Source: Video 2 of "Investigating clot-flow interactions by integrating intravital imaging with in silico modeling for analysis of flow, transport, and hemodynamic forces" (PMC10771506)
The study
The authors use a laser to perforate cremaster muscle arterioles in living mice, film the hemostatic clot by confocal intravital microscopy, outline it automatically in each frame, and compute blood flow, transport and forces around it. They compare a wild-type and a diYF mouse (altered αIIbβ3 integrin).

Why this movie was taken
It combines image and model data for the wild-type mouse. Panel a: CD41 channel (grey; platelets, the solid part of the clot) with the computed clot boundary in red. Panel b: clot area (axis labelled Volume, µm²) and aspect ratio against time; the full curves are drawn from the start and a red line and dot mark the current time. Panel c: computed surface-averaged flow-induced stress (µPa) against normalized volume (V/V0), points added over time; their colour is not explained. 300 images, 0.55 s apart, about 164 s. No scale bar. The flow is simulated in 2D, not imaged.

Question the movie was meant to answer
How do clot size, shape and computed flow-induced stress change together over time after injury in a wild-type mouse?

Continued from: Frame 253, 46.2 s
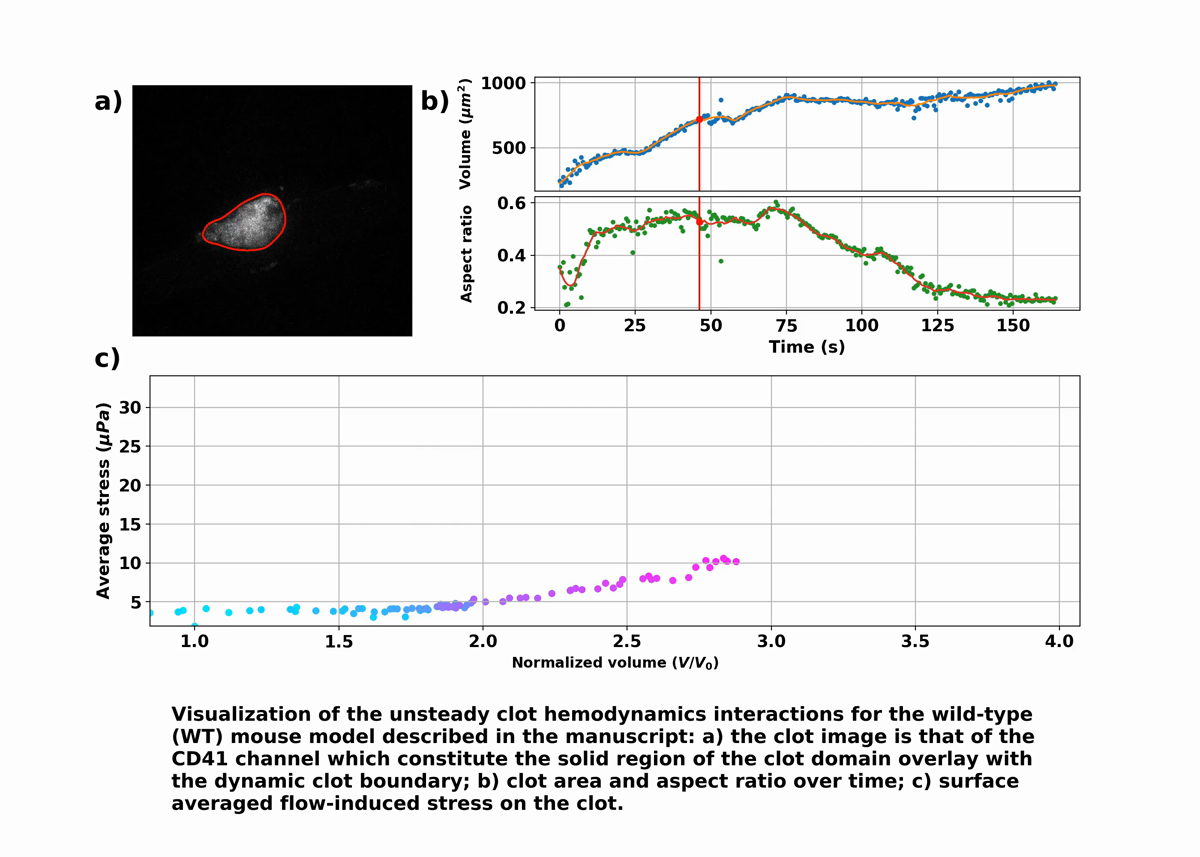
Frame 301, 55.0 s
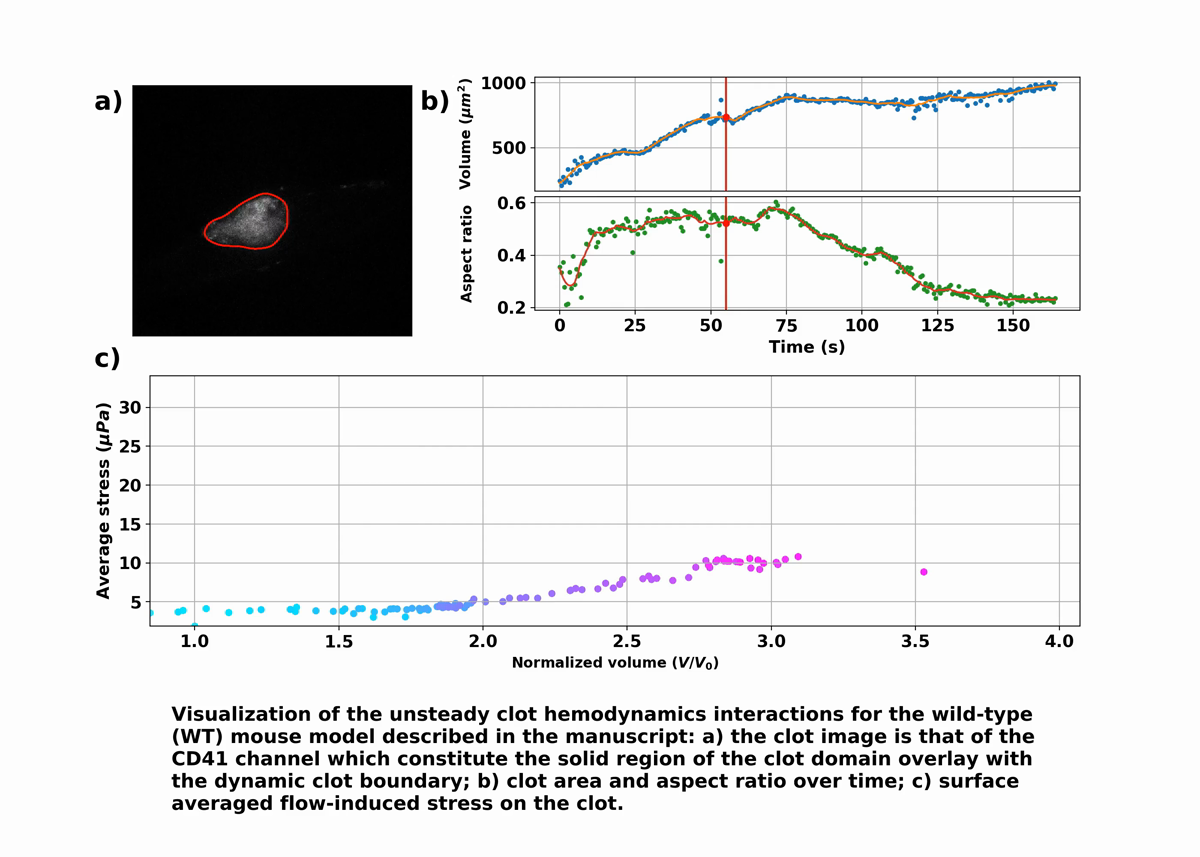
The wild-type plug reaches a second pause in growth: smoothed area rises only from about 710–720 to 730 µm² by roughly 50 s, then holds near 735, while aspect ratio stays near 0.52. The anchored body barely changes. Its blunt end advances slightly, and its tapered end and lumen-facing edge fluctuate with little net gain. Platelet capture is probably again close to balanced by loss or tightening, perhaps because high modelled shear at the narrowed surface limits new attachment. CD41 signal dims through the interior by the last scan, which a focus shift could explain as well as looser packing or loss.

Faint CD41 signal extends beyond the tapered end, enters the outline briefly near 53.6 s, then drops out. These are probably loosely held or passing platelets, possibly some being shed.

Computed stress stays near 9–11 µPa. One outlying point, at V/V0 near 3.5 but only about 9 µPa, matches the tail's brief area spike, supporting the idea that the tail dilutes average stress rather than showing real unloading.

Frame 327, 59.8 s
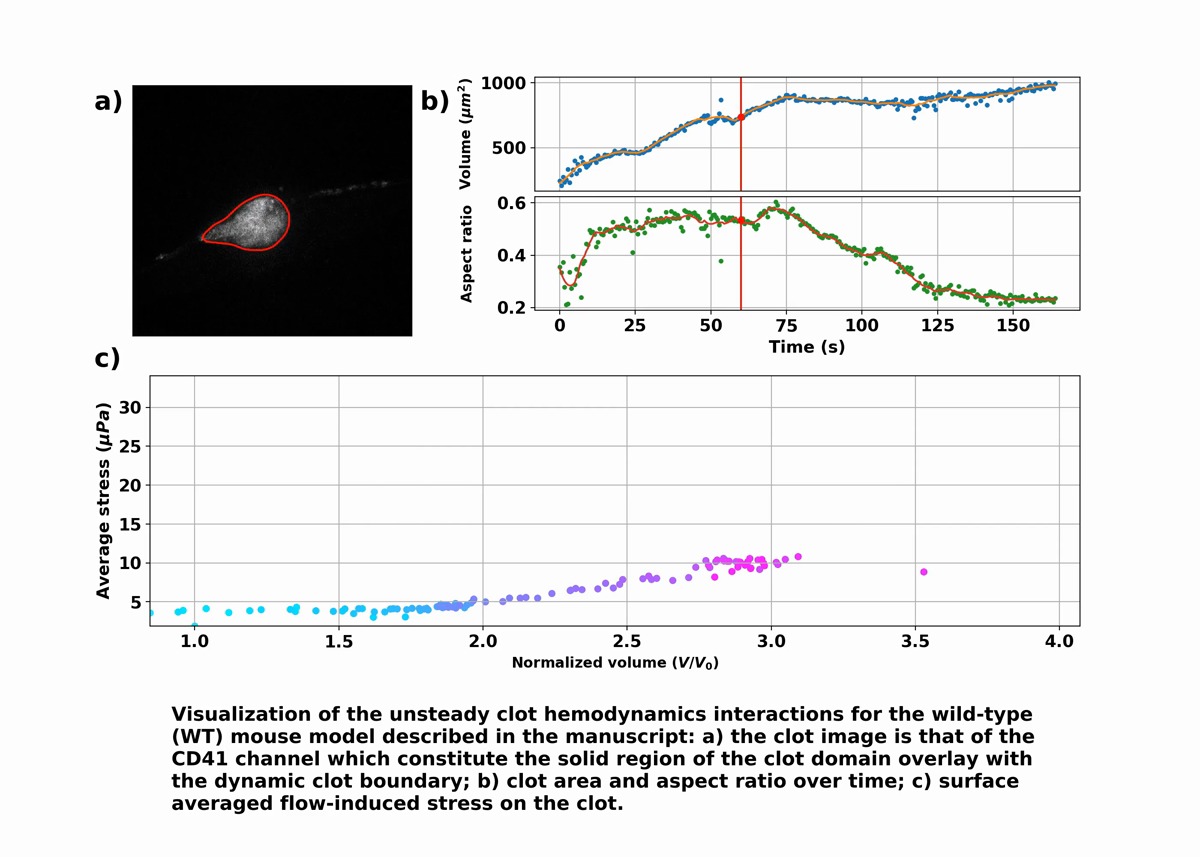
The wild-type plug remains paused until about 57 s, then begins growing again: smoothed area dips to about 715 µm² and recovers to about 735. The earlier balance of capture and loss may be tipping back towards capture. The plug also redistributes slightly: its blunt end and lumen-facing edge advance a little, while the tapered end narrows to a point along the vessel wall. Sparse platelets there may have detached, been pulled in or left focus. Aspect ratio stays near 0.53.

CD41 signal recovers through the interior, making a focus or detection change the likelier cause of the earlier dimming than platelet loss. Platelets along the anchored wall become more visible beyond both ends, while those on the far wall fade, which also fits a small focal shift. Some may be newly held there.

Computed stress is mostly 9–10.5 µPa, with one value near 8 at V/V0 of about 2.8. Similar areas therefore carry different modelled loads, so outline shape probably matters as well as size.

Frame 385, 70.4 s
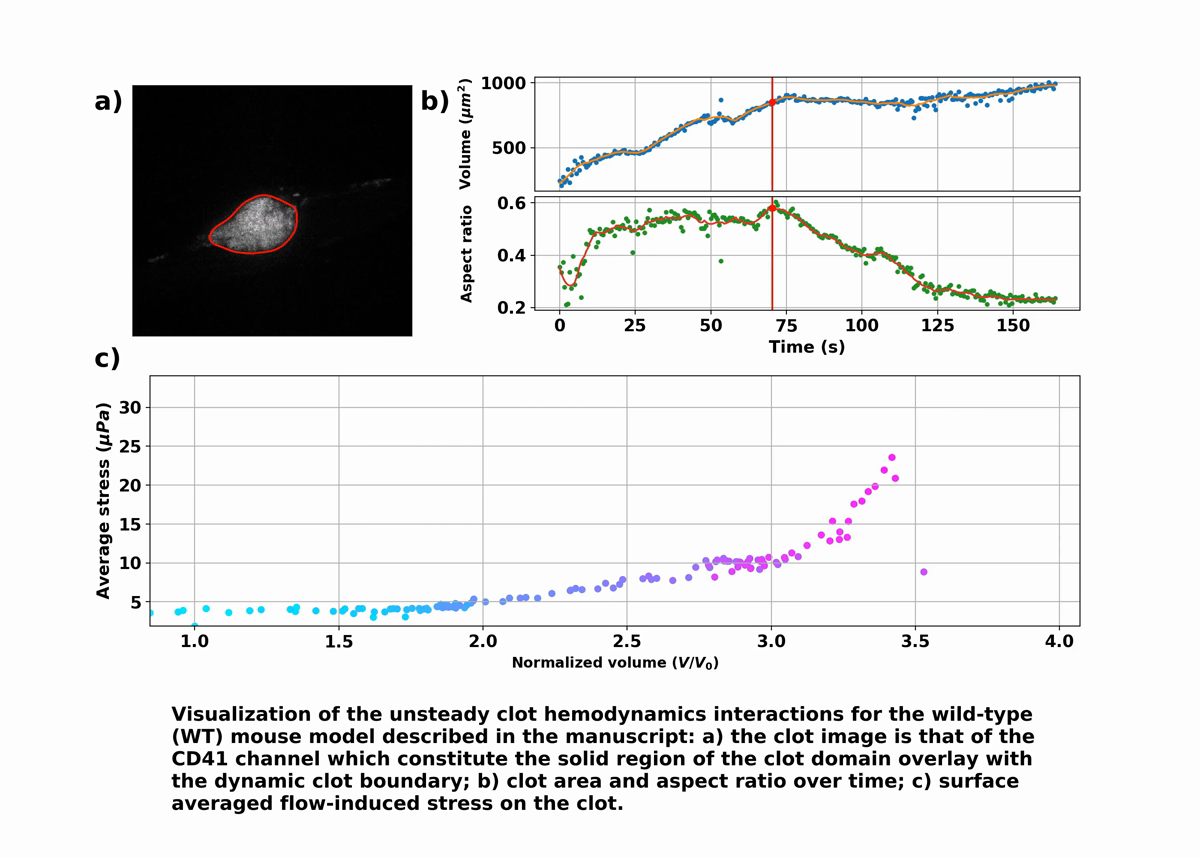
The wild-type plug has resumed sustained growth, mostly at its blunt end, and smoothed area climbs from about 735 to 850 µm². The lumen-facing flank moves outward a little and the shoulder beside the taper fills in, while the opposite edge barely moves. Platelets are probably binding exposed flanks of the mass. CD41 signal stays dense throughout, with no visible break-up.

Near 65–67 s the pointed tip drops out of the outline, though faint CD41 signal remains beyond it. This shortening, with the fuller body, lifts aspect ratio from about 0.53 to 0.58. Joined up, the near-wall platelet lines would pass through the plug, so part of it may occupy the puncture or lie outside the lumen.

Computed stress more than doubles, from about 10 to 21–23 µPa, for roughly a sixth more area. Acceleration through a narrowed model channel would explain this, and losing the low-stress tail may add to it, as a 2D model may overstate the constriction.

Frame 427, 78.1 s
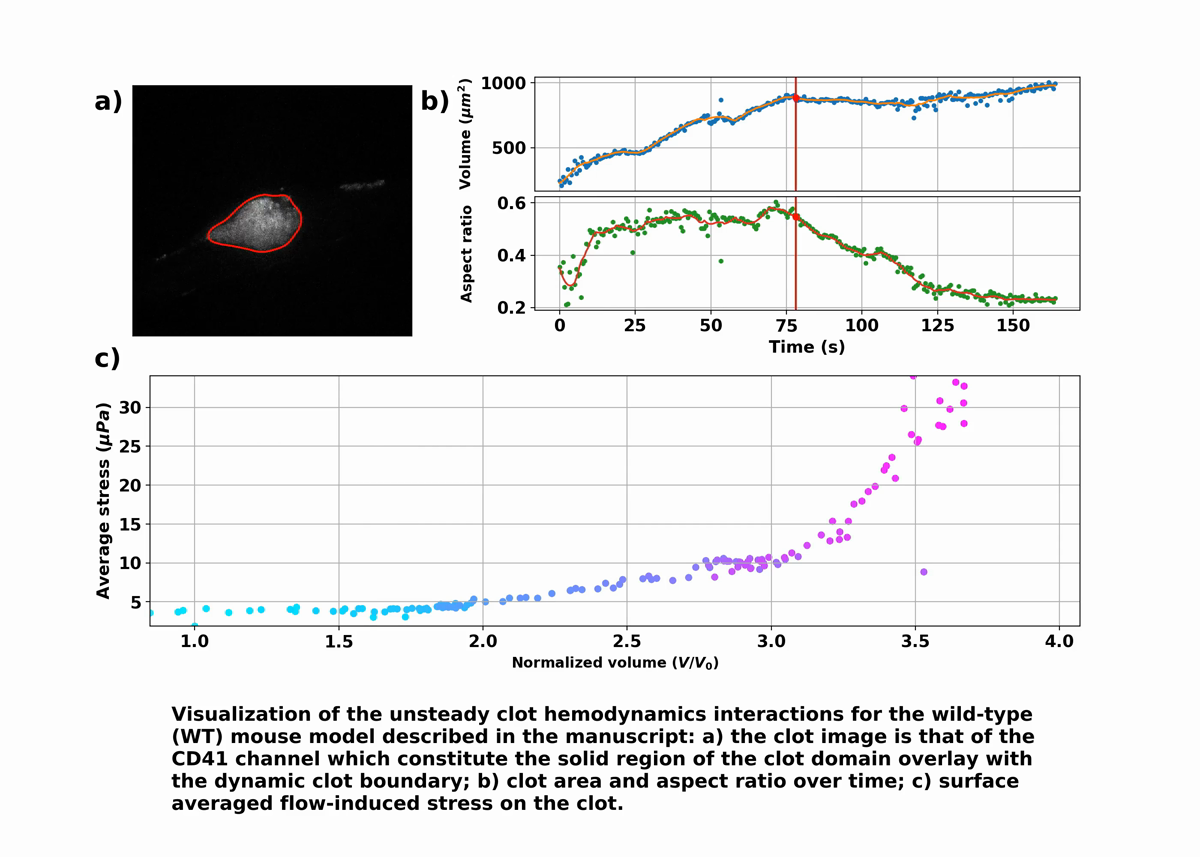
The wild-type plug finishes this growth burst and begins to change shape: smoothed area rises from about 850 to 890 µm² by roughly 76 s, then levels off. Its blunt end advances slightly, while the tapered end lengthens and narrows as its lumen-facing side hollows. Aspect ratio falls from about 0.58 to 0.54. Flow may be drawing weakly bound platelets along the wall, although the outline may simply be taking in sparse platelets again.

At the blunt end's shoulder, away from the presumed lumen, the outline now encloses a dim pocket with a few bright spots. Loose platelets may be bridging there, so not all the added area is dense plug. The interior also dims; a focal shift or looser packing could explain this. Beyond the blunt end, a brighter CD41 streak persists along the near wall, probably held platelets.

Computed stress climbs from 21–23 to mostly 26–33 µPa, but varies widely at similar areas, with at least one point at the plot's upper limit. Outline shape therefore probably matters strongly once the modelled channel is narrow.

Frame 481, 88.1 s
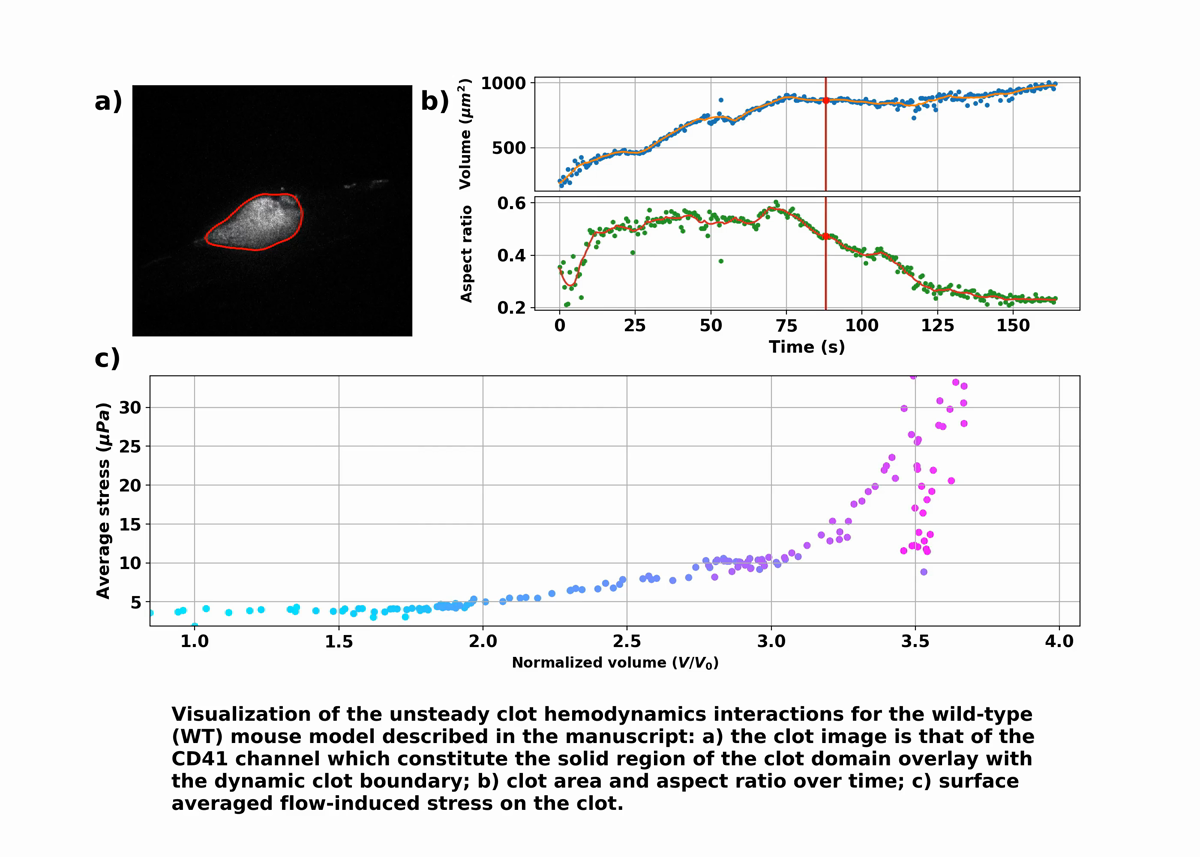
The wild-type plug stops gaining area but remodels into a lower, more streamlined mass. Smoothed area eases only from about 890 to 870 µm², while aspect ratio falls steadily from about 0.54 to 0.47. Its lumen-facing edge draws back by roughly 2 µm, mainly near the blunt end, and the taper reaches a little further along the wall. Flow may be bending the mass or shifting weakly bound platelets, while platelet contraction tightens it; CD41 cannot separate these.

The dim pocket at the blunt shoulder persists, so it is a real sparse region, not scan noise. The near-wall streak beyond that end thins into separate spots, suggesting some platelets there left or moved out of focus.

Computed stress collapses from about 30 to 12 µPa by roughly 86 s, then steadies, at V/V0 near 3.5. Size alone therefore does not set the load. If the far wall stayed where it was last seen, the modelled gap widened from about 6 to 8 µm; a small withdrawal from so narrow a gap could relieve stress sharply, so the earlier peak probably reflected protrusion. A 2D channel, where blood cannot pass around the sides of the plug, may exaggerate it.

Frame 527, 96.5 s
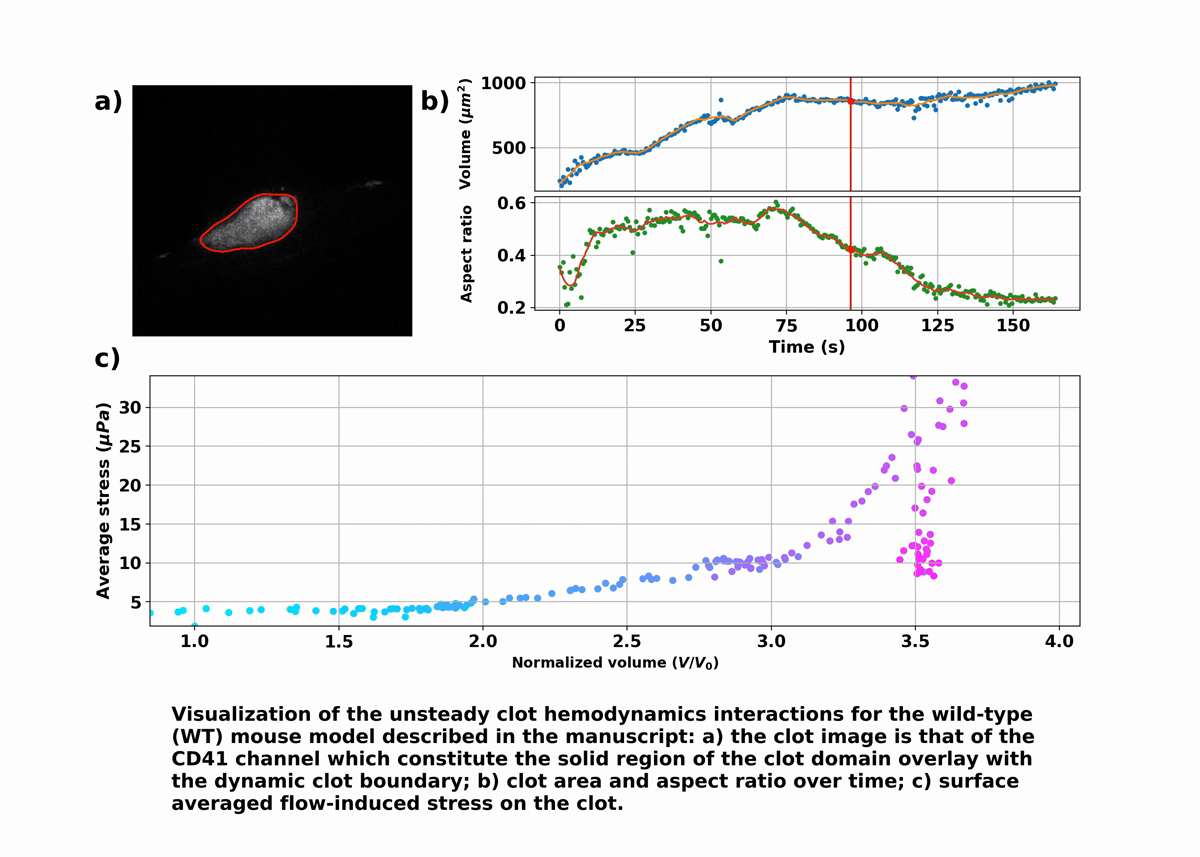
The wild-type plug keeps deforming without gaining area: smoothed area stays near 865–870 µm² while aspect ratio falls from about 0.47 to 0.42. Its mass shifts gradually along the vessel toward the tapered end, which advances and broadens, while the blunt end and the lumen-facing flank beside it draw back. This matched gain and loss suggests that flow is probably dragging and shearing a soft mass still held at the wall. Platelet loss at one end balanced by capture at the other would look similar, and flow direction is not imaged. The sparse pocket persists at the blunt shoulder.

A CD41 spot becomes clear beyond the taper in the last scan, but no piece is seen leaving the plug, so it may be a passing platelet.

Computed stress drifts from about 12 to 8–10 µPa, values last seen at V/V0 near 2.8–3.0. Withdrawal from the modelled narrow gap therefore offsets the plug's greater size, supporting shape as a main control on load.

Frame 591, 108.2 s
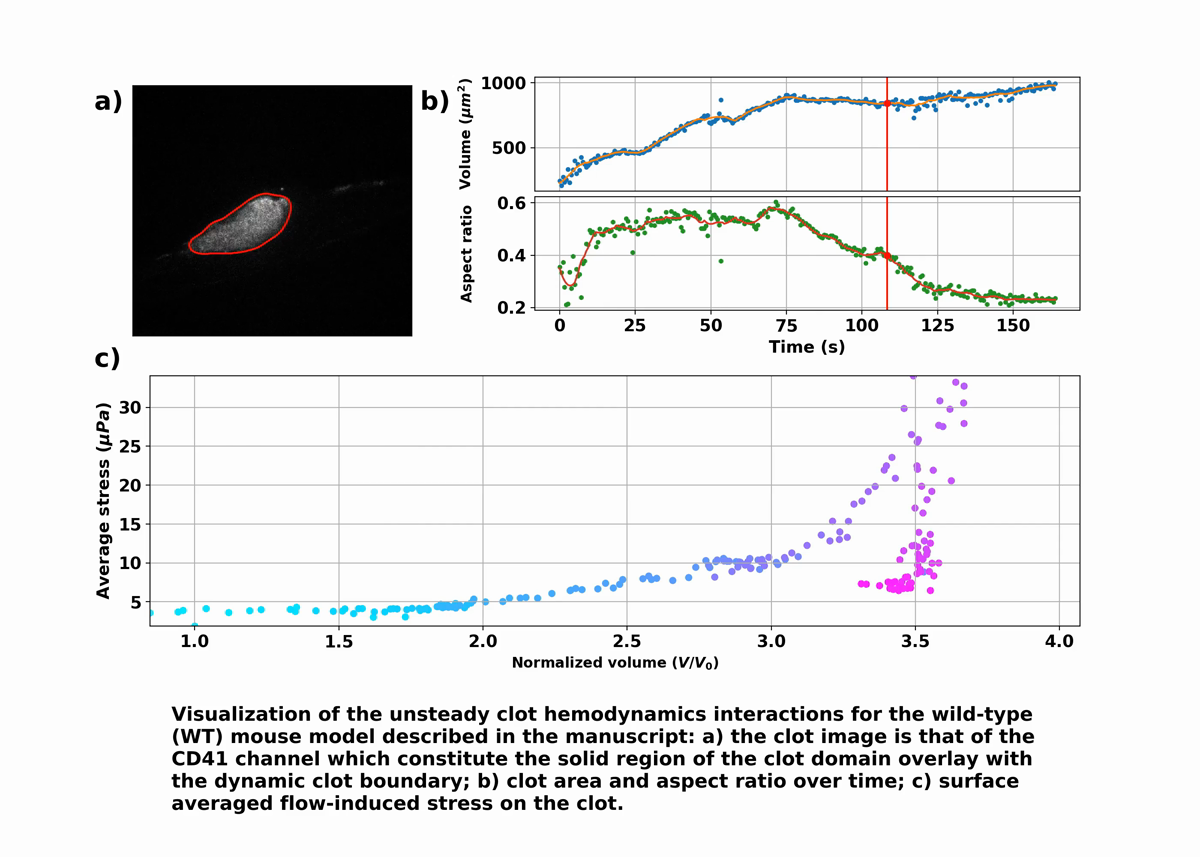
The wild-type plug keeps shifting along the wall, but the movement slows after about 102 s. Its taper advances while its blunt end draws back, then both ends move little beyond scan-to-scan variation. Aspect ratio accordingly stalls near 0.40 after slipping from 0.42. Smoothed area falls only from about 865 to 840 µm², so loss or tightening now slightly outweighs capture. Adhesion and contraction may be resisting further drag, or the lower profile may simply feel less of it; neither resistance nor drag is imaged.

The sparse pocket at the blunt shoulder shrinks to a narrow notch as the edge retracts, consistent with loose platelets being pulled in or lost, although no departing fragment is visible. Several CD41 spots persist along the near wall beyond that end, probably held platelets.

Computed stress falls from 8–10 to about 6.5–7.5 µPa at V/V0 of about 3.3–3.5. During growth, similar areas carried roughly 13–25 µPa, so the lower shape largely relieves the modelled load without much loss of plug area.

